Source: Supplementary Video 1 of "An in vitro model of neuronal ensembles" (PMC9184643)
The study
The authors grow dissociated hippocampal cells from E17-18 mouse embryos as 3D cultures, image their calcium activity over weeks, and test the cultures as a model for studying brain network function and disease-related mutations.

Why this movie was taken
It compares two culture formats. Left (panels are not labelled; assigned from the layout and caption order): individual isolated spheroids, made in an agarose micro-mold. Right: a Modular Neuronal Network (MoNNet), grown on a non-adhesive PDMS mold, where spheroid units and the connections between them form by self-organization. Cells appear to be wild type (probably CD-1 mice) with no drug mentioned; culture age is not stated. Neurons express the calcium sensor GCaMP6f from the synapsin promoter (AAV), shown in grey, brighter when calcium rises, a proxy for neuronal activity. Wide-field fluorescence at 37 °C, recorded at 30 frames per second for about 5 min; only a subset is shown. The printed clock runs from 0.00 to about 188.65 s. Scale bar 500 µm.

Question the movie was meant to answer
How does calcium activity behave over time within and between spheroid units in each format?

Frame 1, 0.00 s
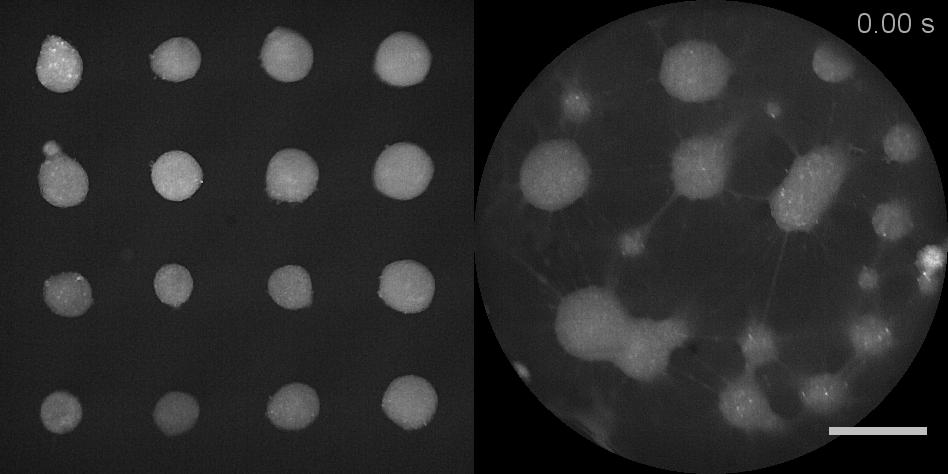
Dissociated embryonic hippocampal cells have re-aggregated into dense spheroids, each a small recurrent circuit of neurons, probably with some glia that the synapsin-driven sensor does not report. When a neuron fires, calcium enters through voltage-gated channels and, at excitatory synapses, NMDA receptors, and GCaMP6f brightens. In related cultures, recurrent excitation can recruit most neurons into a brief shared burst, which inhibition, synaptic depression and slow potassium currents then end.

The two formats differ in wiring. In the micro-mold, sixteen spheroids roughly 200-300 µm across sit apart with no visible processes between them, so each should keep its own rhythm. In the MoNNet, units range from about 100 µm or less to elongated or fused masses 400-500 µm long, and thin strands, probably bundles of axons and dendrites perhaps with glia, span the gaps. If these carry functional synapses, a burst in one unit could recruit its neighbours; the movie tests this through timing.

No MoNNet unit stands out as bursting, so that tissue is probably near resting calcium. One corner isolated spheroid is speckled with bright cells and may be finishing a burst. One frame cannot establish either: dim spheroids and bright spots may also reflect sensor expression, tissue thickness or damaged, calcium-loaded cells.

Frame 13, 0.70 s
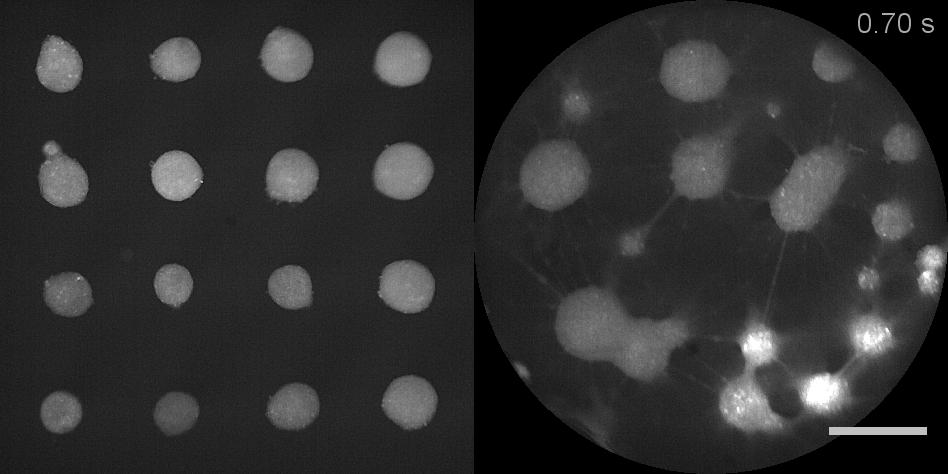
A local part of the MoNNet has fired a shared burst. Four linked small units on its lower right more than double their signal within 0.35 s, so many neurons in each probably fired nearly at once. Known axonal and synaptic delays across these gaps are milliseconds to tens of milliseconds, so excitation could travel along the visible bridges, but the order of recruitment is not resolved. The bridges brighten too, consistent with calcium entry into active neurites, though light scattered from the units contributes.

Full recruitment is selective but drive spreads more widely. The lower of the paired rim units nearly doubles, its right-hand neighbours gain 30-50% and the elongated unit about 20%, while the top, left and central units and the fused mass gain under 10%, the mass despite its strands toward the group. A visible strand therefore does not guarantee enough drive to ignite a burst. By 0.70 s the lower-left unit of the four is already fading while the others stay high, suggesting unit-specific burst termination.

Most isolated spheroids hold steady, but the speckled corner one dims from about 30% to 12% above rest, as expected at the end of its own burst.

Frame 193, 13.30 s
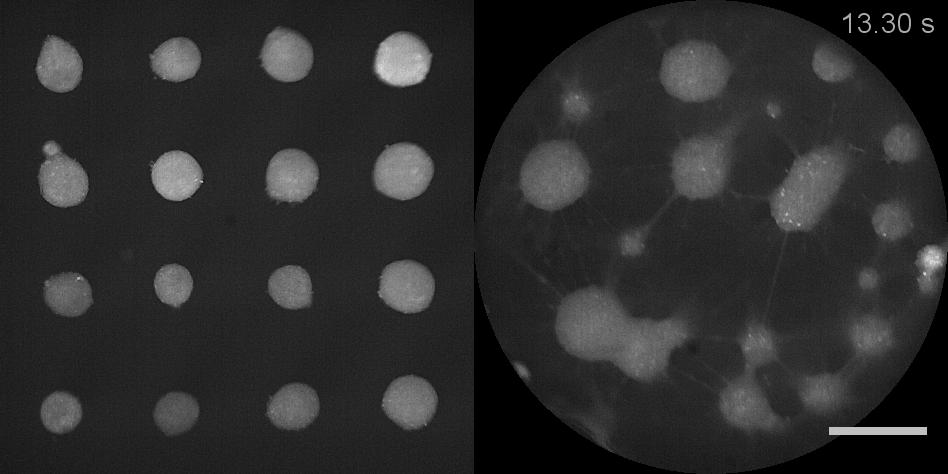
The MoNNet burst has ended and no second group burst follows in these 12.6 s. All four linked units have lost most of their signal by 2.80 s and are near baseline by 4.90 s, as expected once firing stops and pumps and exchangers clear calcium. Synaptic depression and slow potassium currents may then hold the group refractory; in small hippocampal microcultures, several-second bursts are followed by a long refractory period attributed to transmitter depletion [PMC4446271].

Single neurons stay active between bursts: cell-sized spots flare and fade in the recovered units, and several light up together at one end of the elongated unit by 13.30 s without having recruited the rest so far. The upper rim unit stays bright throughout, suggesting strong expression or sustained calcium load.

The isolated spheroids now show their own bursts. One right-column spheroid peaks at 11.55 s and its corner neighbour starts near 12.3 s and peaks at 12.95 s, almost uniformly across its face. Each rise is over in about 2 s at half height. This staggered timing fits independent rhythms without connecting neurites, though two neighbouring events cannot prove independence.

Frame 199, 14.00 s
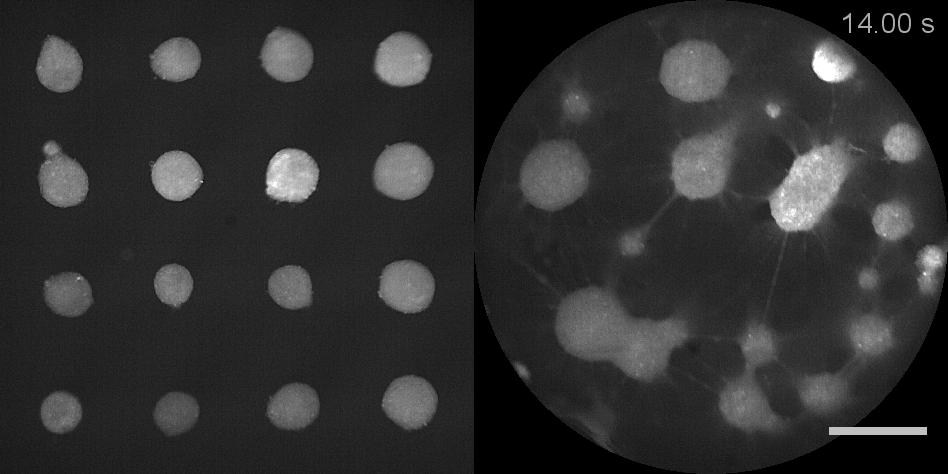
A second part of the MoNNet has now fired together, centred on the elongated unit. Cells at one end of it were already active at 13.30 s and still were at 13.65 s, when the unit as a whole had not risen; by 14.00 s all of it is bright, about 75% above rest. The earlier sparse firing may have been build-up or an igniting site, but it could also be coincidental.

The upper-right rim unit more than doubles, the tiny unit between and the two right-hand units gain 50-75%, and the central and top units 20-30%. Neurites around the elongated unit brighten too, partly from scattered light. Who led is unresolved, since all rise within one 0.35 s step. The earlier four-unit group gains only about 12-25% despite a strand toward it, so it probably receives drive too weak to ignite it, or is still depressed.

One interior isolated spheroid also bursts, while the corner one fades and its other neighbours hold steady, again favouring independent rhythms. Its timing match with the separate MoNNet culture must be chance, a caution against reading coupling from single coincidences.

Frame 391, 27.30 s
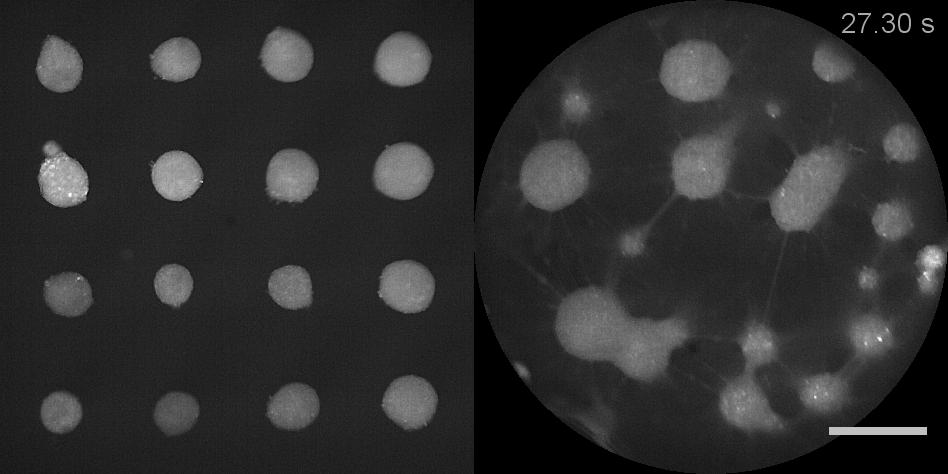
The four-unit MoNNet group has fired together again, suggesting that these linked spheroids form a functional module that is recruited repeatedly. Nearly every unit rises slightly in one 0.35 s step at 24.85 s, by about 10-20% in the top, central, elongated and right-hand units; only the four-unit group goes on to a burst, peaking at 25.20 s with the lower pair most and the right unit least. Drive therefore seems to reach most of the network while ignition stays local. The group has mostly faded by 27.30 s, when another weak rise of about 10-25% appears in all units at once. The lower-left unit, first to fade last time, is now among the brightest, so termination order may vary.

The elongated unit joins only weakly, perhaps through weak coupling or lingering depression after its own burst. That burst had largely collapsed by 16.10 s, yet scattered neurons kept firing until at least 22.75 s without a second burst, so sparse firing alone was not sufficient.

Among isolated spheroids, six burst in turn. Two top-row neighbours peak at 17.50 and 17.85 s, but two distant ones also nearly coincide near 23 s; without visible neurites, chance overlap of independent rhythms probably explains both.

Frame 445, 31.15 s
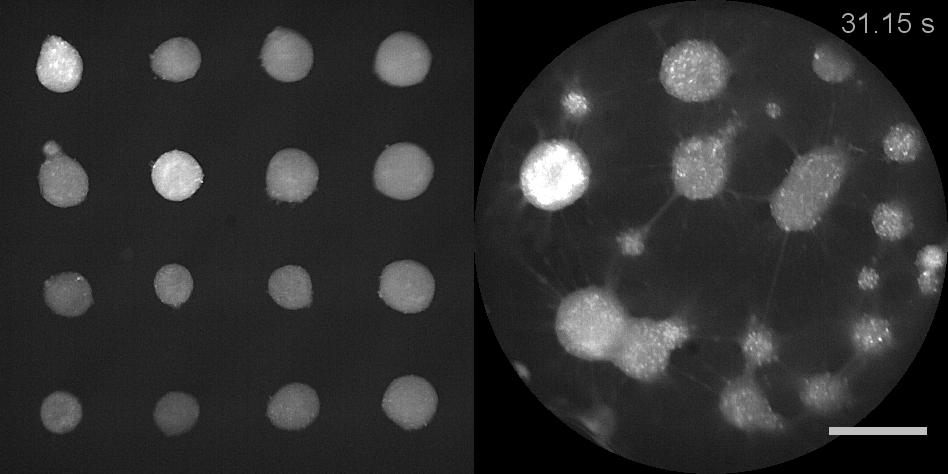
The MoNNet's larger units now join the bursting, in two bursts under 2 s apart rather than one spreading wave. After the weak shared rise at 27.30 s, the fused mass, the four-unit group, the lower right-rim units and the relay unit between mass and central unit ignite by 27.65 s, while the left, top and central units stay low. The strands between mass and group probably can carry effective drive, though not in every burst. The mass fades to about 50% above rest by 28.70 s.

By 29.05 s every unit rises again, the mass most, and by 29.40 s the left, top, central, relay, elongated and right-rim units burst together with the mass. The elongated unit gains about 70%, close to its burst near 14 s. Mass and relay rise earliest, so they may have ignited the rest, but the order within 0.35 s is unresolved. The group re-fires under 3 s after its last burst and again at 29 s, so a long refractory hold is not obligatory. The left unit stays near the display maximum until about 31 s, so its neurons probably fire longer.

Two isolated spheroids start at about 30.1 and 30.5 s and are near peak at 31.15 s, while most hold steady.

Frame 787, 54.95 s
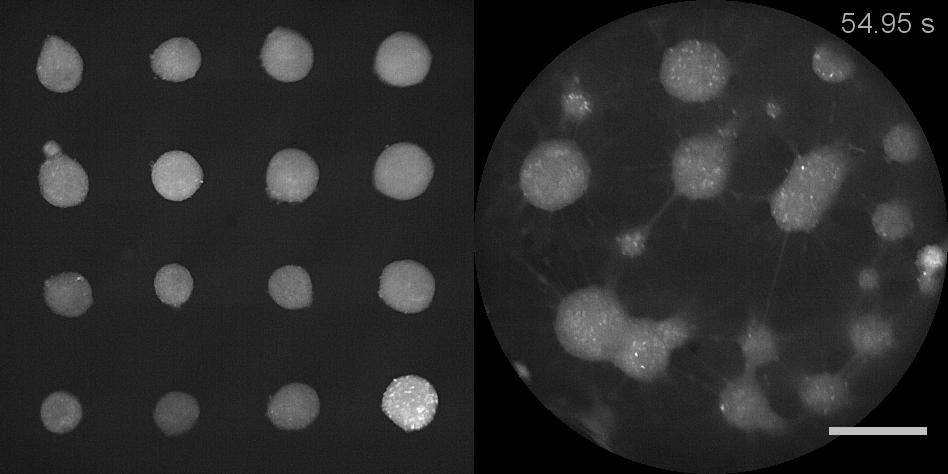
The MoNNet winds down from its network-wide burst, but the fused mass keeps re-firing. The left unit, last to stay bright, has lost most of its excess signal by 35.00 s, and other units settle by about 40 s as firing stops and calcium is cleared. The mass, however, bursts again at 34.30 s, together with the group's lower-left unit and more weakly its upper-left one, and at 37.10 s nearly alone, about 80-90% above rest, with smaller rises until about 43 s. Its recurrent circuit is thus not silenced by the large burst, and it drives its nearest neighbours only sometimes. The upper-right unit also bursts at 49.00 s, about 70% above rest, and flares again at 51.10 s without visibly recruiting others.

More single neurons now flicker than before the network burst: active spots are several times more numerous in the top unit and the fused mass than at 10-13 s, so excitability probably stays raised afterwards.

Isolated spheroids keep their own schedules: a corner one peaks at 37.45 s, a right-column one at 42.00 s, an interior one at 43.75 s, a top-row one at 50.75 s and another corner one at 54.25 s, each while its neighbours stay steady. This staggering again favours rhythms generated within each spheroid.

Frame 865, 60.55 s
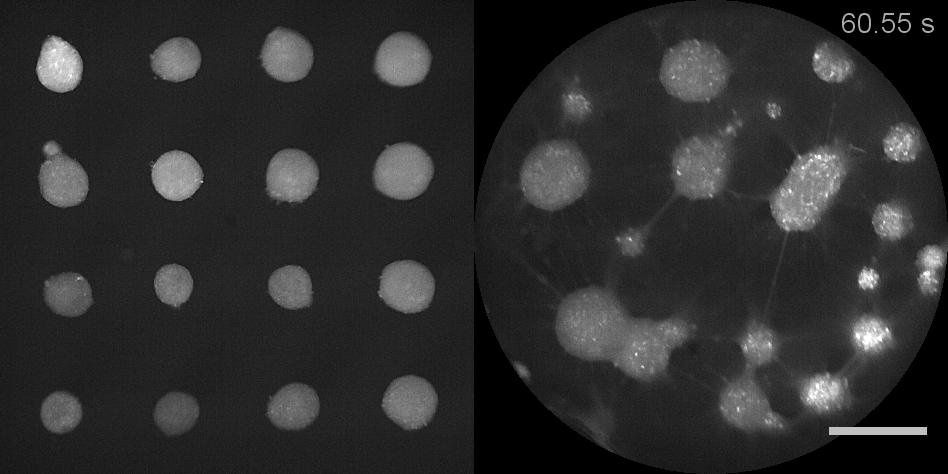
The quiet spell ends as the MoNNet's right side fires two bursts about 2.4 s apart. At 57.40 s the elongated unit and its upper-right and right-hand neighbours fire within one 0.35 s step, resembling the 14.00 s partnership and suggesting a second recurring module; the lower rim unit doubles and the group's right unit gains about 70%. Most dip by 59.15 s.

All of them rise again by 59.50 s and peak near 59.85 s, the elongated and lower right-hand units as strongly as before. This time the four-unit group follows: its two right units and the tiny unit above them nearly triple, its two left units gain about 65-110%. At 59.50 s the upper-right and upper right-hand units are nearest their peaks and the group furthest from them, so excitation may have travelled down the right rim within a few tenths of a second, although a shared ignition remains possible. Why the second burst recruits the group and the first does not is unknown; the first may have primed it. The left, top, central and fused units stay near baseline, so spread is again selective.

Among isolated spheroids, the corner burst subsides, one interior spheroid peaks at 57.40 s and the opposite corner one rises from about 60 s, without their neighbours.

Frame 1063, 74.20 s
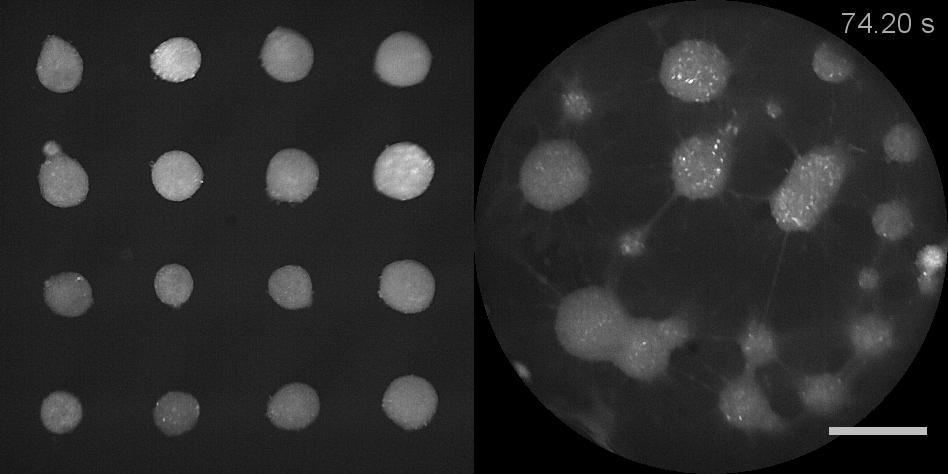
The MoNNet's right-side burst has ended without visibly spreading. The right-rim units and the four-unit group fade strongly by 62.65 s and are near baseline by about 65 s, as firing stops and calcium is cleared, while scattered neurons stay active in the elongated unit. Activity then builds elsewhere: a few cells brighten along one side of the central unit from 67.55 s, then more there and in the top unit by 74.20 s, without a unit-wide burst. Brief shared rises of roughly 5-10% touch the top, central and several other units at 70.35 and 72.10 s. Sparse firing of this kind preceded the elongated unit's 14.00 s burst but led to none at other times, so recruitment may be building or may fail.

Eight isolated spheroids burst in turn, each for about 2 s at half height. Three separated ones peak between 64.05 and 65.45 s, two bottom-row neighbours together at 71.05 s, and two separated ones near 74 s. Overlap regardless of distance, with others steady, fits frequent independent rhythms better than coupling or a culture-wide disturbance. One bottom-row spheroid retains a few bright cells, so some neurons probably outlast the shared burst.

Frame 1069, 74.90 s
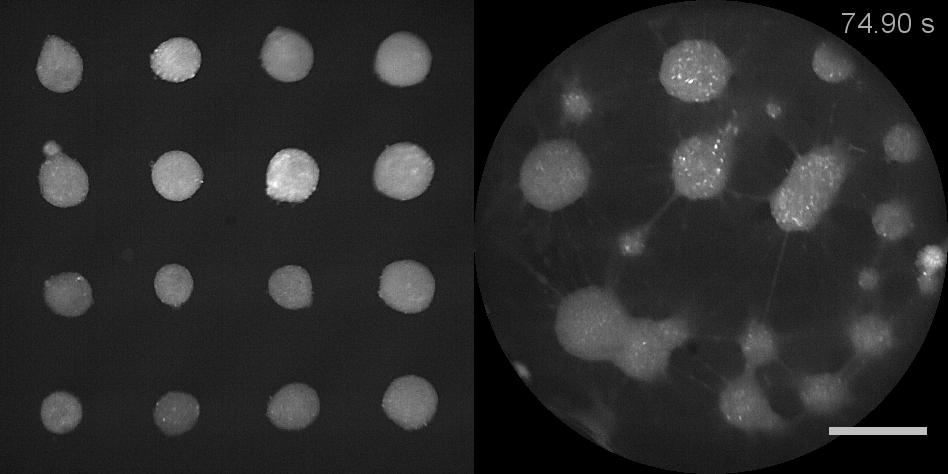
One interior isolated spheroid ignites a population burst while its right-hand neighbour's burst ends. The igniting spheroid is partly raised by 74.55 s and near its peak, about 40% above rest, by 74.90 s, across its whole visible face but most strongly along its left and lower-left side. Recurrent excitation has probably recruited most of its neurons. The stronger side may hold more active or more strongly expressing cells, and these samples do not show a wave crossing the tissue.

The neighbour is past its peak at 74.55 s and has lost over half of its excess signal by 74.90 s, so its neurons have probably largely stopped firing and are clearing calcium. This apparent hand-off is best read as chance, since no neurites visibly join the two and the other adjacent spheroids hold steady. A top-row spheroid, diagonal to the igniting one, dips at 74.55 s and rises again at 74.90 s, so one burst can contain two closely spaced bouts of firing.

In the MoNNet, sparse cells stay active in the top, central and elongated units. At 74.90 s the top and central units gain about 10% together, a weak shared event that ignites no unit-wide burst.

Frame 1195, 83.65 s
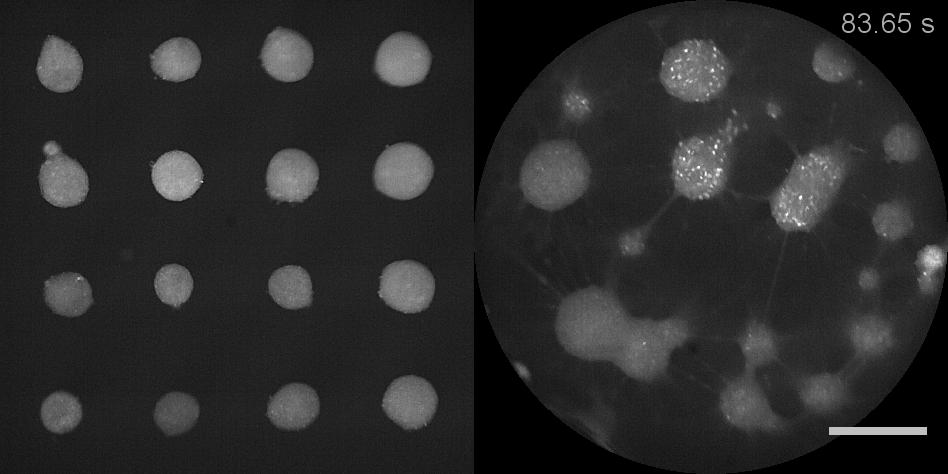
Sparse firing is spreading through several MoNNet units without tipping into a population burst. In the central unit, active neurons were concentrated on the right side and along its upper extension at 74.90 s; by 83.65 s bright cells dot most of its face. The top and elongated units also show many changing active cells, yet the tissue between these cells stays comparatively dim. Brief shared rises, the clearest at 80.85 s at roughly 5-15% in most units including the four-unit group, show that weak drive still reaches much of the network. Inhibition, depressed synapses or too little synchrony may keep it below the ignition threshold. The left unit and fused mass stay near baseline.

The interior isolated spheroid ends its burst quickly, with its excess signal much reduced by 76.30 s and nearly gone by 77.70 s, as firing stops and calcium is cleared. Its left neighbour fires its own burst, peaking at 79.80 s and down by about 81.5 s. That lag of over 4 s, without visible neurites, favours a separate rhythm. The bottom-row spheroid's lingering bright cells have also quietened by 76.30 s, so they outlasted its shared burst only briefly.

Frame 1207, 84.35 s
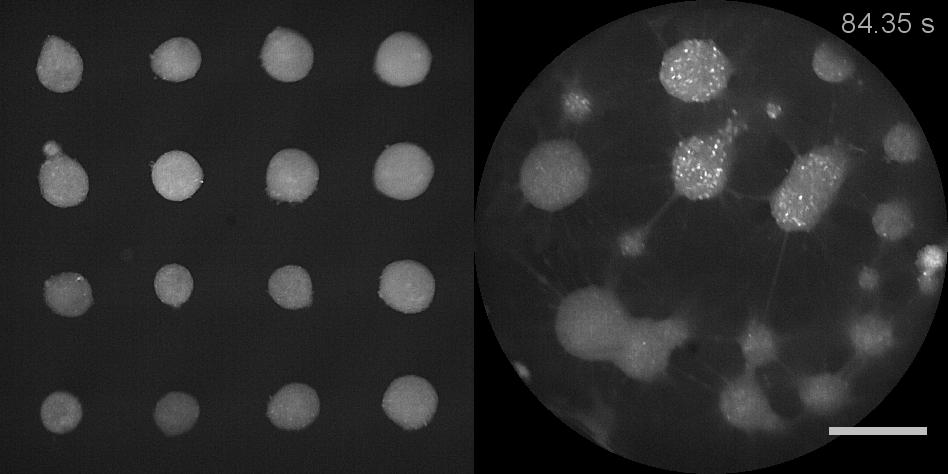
A weak event now sweeps the whole MoNNet at once, yet no unit tips into a full population burst. Between 83.65 and 84.00 s almost every unit rises in one 0.35 s step: the top unit by about 30%, the central by 20%, and the elongated, right-rim and four-unit-group units by roughly 10-20%, with the left unit and fused mass only about 5%. Space between units hardly changes, so this is not flicker in the light. By 84.35 s much of it has gone. Many neurons in distant units probably received a brief shared volley, which shows coupling across the network, but inhibition or depressed synapses stopped it from becoming self-sustaining. The top unit's full bursts gain about five times as much.

Between such events the same neurons remain bright across the top and central units and at the lower end of the elongated unit, which suggests repeated firing or slowly clearing calcium. A few cells in the tiny unit between the top and elongated units brighten by 84.35 s, perhaps driven by these neighbours or firing on their own.

The isolated spheroids hold steady, with no new burst in this short interval.

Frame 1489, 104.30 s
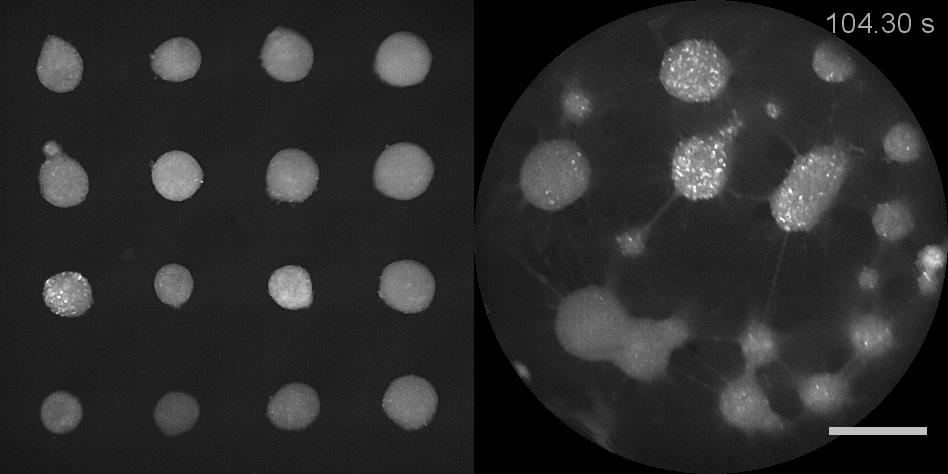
Sparse firing now reaches more of the MoNNet, and the four-unit group begins small shared bursts. The top, central and elongated units keep flickering with many active neurons. A few cells light up in the left unit from 91.00 s, and more appear there and in the right-rim units by 100.80-104.30 s, while the fused mass stays near baseline. The group fires together weakly at 97.30 s, more at 98.70 s, and most at 101.85 s, when its lower pair gains about 70%. This growing series suggests recovering synapses bringing the module closer to threshold. At 104.30 s nearly every unit rises slightly, the group by about 25-35%. The larger units do not burst, and some 30 s of dense firing suggests a sustained, poorly synchronized state limited by inhibition or depressed synapses.

Nine isolated spheroids start a burst in turn, from a corner one at 86.10 s to one starting near 104 s. Five of them peak between 97.30 and 100.10 s, in scattered positions. The left-column spheroid speckled with bright cells at 104.30 s peaked at 102.55 s, so some neurons outlast its shared burst.

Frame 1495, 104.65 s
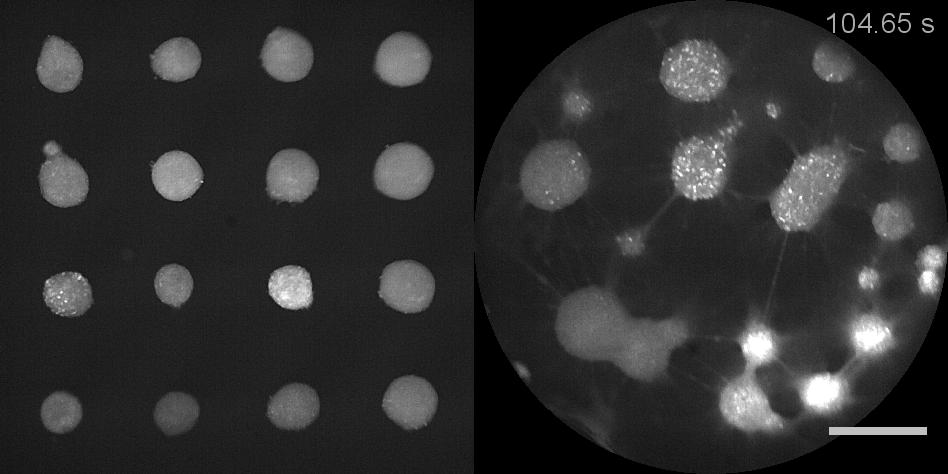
The four-unit MoNNet group has fired a full shared burst, its first of this size since about 60 s. All four were already slightly raised in the weak network-wide rise at 104.30 s; by 104.65 s they have more than doubled, the lower-left unit least, perhaps because fewer of its neurons fired. Recurrent excitation has probably carried this group past the ignition threshold, while the same weak drive failed to ignite the others. The tiny unit above the right unit and the lower unit of the rim pair join, as in earlier bursts, which strengthens the case for a recurring module. The bridges brighten too, partly from scattered light. Who led is unresolved.

Full recruitment stops there. The densely firing elongated, central and top units show no burst, and many of their bright cells dim slightly, while the left unit and fused mass stay near baseline. Asynchronous firing and population bursting can thus coexist in one network.

Among isolated spheroids, one brightens further while its speckled row-mate dims, as expected if the latter is late in its burst.

